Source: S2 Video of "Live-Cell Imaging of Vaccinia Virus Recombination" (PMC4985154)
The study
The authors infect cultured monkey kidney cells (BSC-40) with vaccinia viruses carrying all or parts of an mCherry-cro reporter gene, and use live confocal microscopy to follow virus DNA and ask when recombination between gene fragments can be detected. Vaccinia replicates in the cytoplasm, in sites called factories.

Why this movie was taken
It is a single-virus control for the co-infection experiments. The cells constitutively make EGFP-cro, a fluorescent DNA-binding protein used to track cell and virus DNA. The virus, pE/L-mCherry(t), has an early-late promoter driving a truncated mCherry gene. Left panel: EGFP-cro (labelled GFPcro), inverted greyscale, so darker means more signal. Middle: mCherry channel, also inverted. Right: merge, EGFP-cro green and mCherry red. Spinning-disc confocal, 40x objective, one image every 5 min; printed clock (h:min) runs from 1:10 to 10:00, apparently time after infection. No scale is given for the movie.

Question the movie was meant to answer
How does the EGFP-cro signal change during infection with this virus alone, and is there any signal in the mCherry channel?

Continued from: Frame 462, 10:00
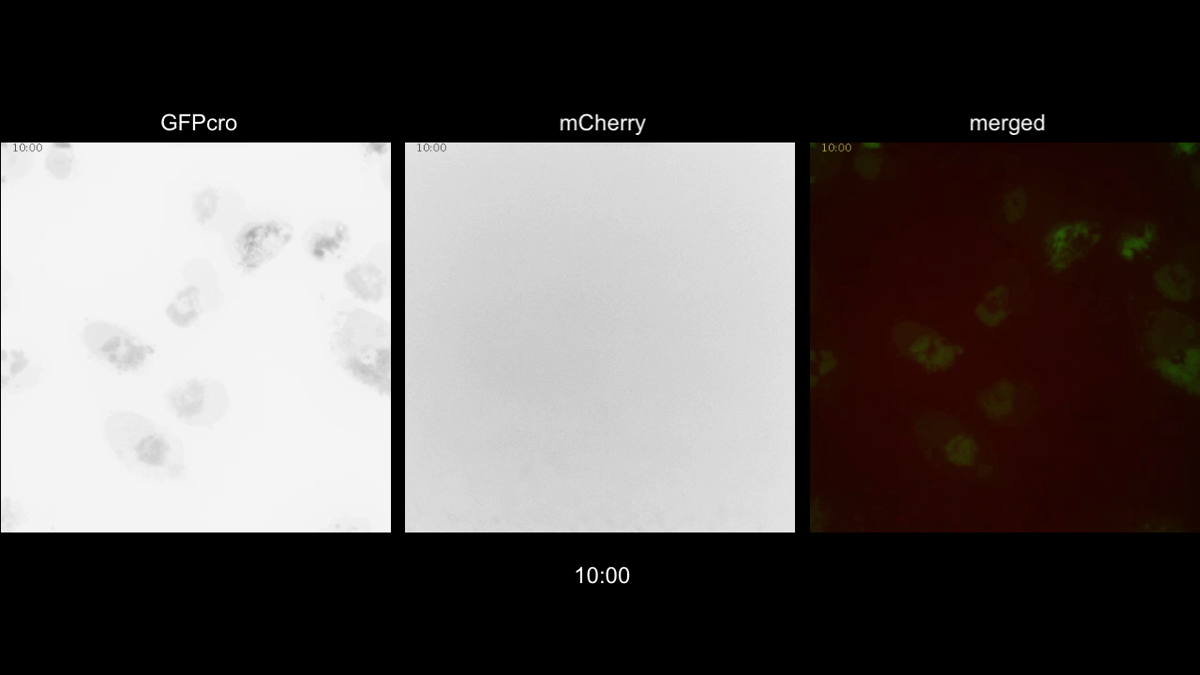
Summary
Vaccinia copies its DNA in the host cytoplasm, and the BSC-40 cells' EGFP-cro reports this by binding viral as well as host DNA. At 1:10 the reporter marks only nuclei. From 1:20 to 1:35 cells recoil and nuclei deform reversibly, possibly through early viral effects on actomyosin. Cytoplasmic points become clear by 1:55 and grow into dense, separate factories from about 2:15 to 3:05; in other work each factory derives from a single particle (PMC6964908). Starts are staggered: the large upper cell's own factories appear only from about 4:00, the earlier foci over its nucleus most likely belonging to its pale, overlapping neighbour. Separate factories meet by 3:25 and many coalesce afterwards. By about 5:00 the older ones pale and become ragged, and the remaining dense ones follow by 6:55 to 8:05. This probably reflects late gene expression and virion assembly, which this label cannot show directly. By 10:00 factories are open, ring-like or granular, and nuclei and most factories are faint. Host shutoff of reporter synthesis, DNA packaging and bleaching could all contribute.

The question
The movie answers the descriptive question clearly for this field. EGFP-cro is nuclear at 1:10, gains small cytoplasmic points at 1:55, fills dense factories at 3:05, and marks paler, irregular and partly merged ones at 5:50. At 10:00 the remaining signal is weak and diffuse. mCherry shows no sustained or factory-associated signal, even at 5:50 and 10:00, when early-late expression should be well established. Its only features are eleven isolated marks, each at one time point and on no factory. The movie alone does not show that the truncated gene is expressed, or that the settings would detect intact protein. The study's companion movies help: the full-length early-late mCherry-cro virus gives factory signal from about 4:05 that becomes intense by 10:00, and co-infection gives faint factory signal by about 7:00, although matched imaging settings are not stated.

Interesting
First, the upper-left cell condenses its chromosomes at 2:15, separates them only around 4:20 to 4:25, and leaves unequal masses. Small foci appear there from about 5:40 and are compact by 6:10. Mitosis may delay factory formation, or infection may disturb mitosis. Confidence is low, from one cell whose chromosome alignment cannot be judged in a flat view; compare many infected and uninfected mitoses using a spindle marker.

Second, joined factories can stay lobed, as beneath the right-hand group at 3:30, yet the long-nucleus cell's mass smooths by 4:25. In other work, ER remnants and other cell material lie between colliding factories, and the viroplasm itself may slow DNA mixing (PMC6964908). Contact is fairly certain here, a barrier inferred. Image an ER marker with two differently labelled genomes, in three dimensions.

Third, opening partly follows each factory's age: at 5:50 the large upper cell's late factories are dense while many older neighbours' are pale. But its small right-hand neighbour, with foci since about 2:45, keeps dense factories until about 7:00, roughly two hours longer than the central cell's of similar age. Age alone is therefore not sufficient, and confidence in it is low to moderate; reporter level or genome number may also matter. Track factories alongside a late-protein or virion label, and block late expression or assembly after replication begins.

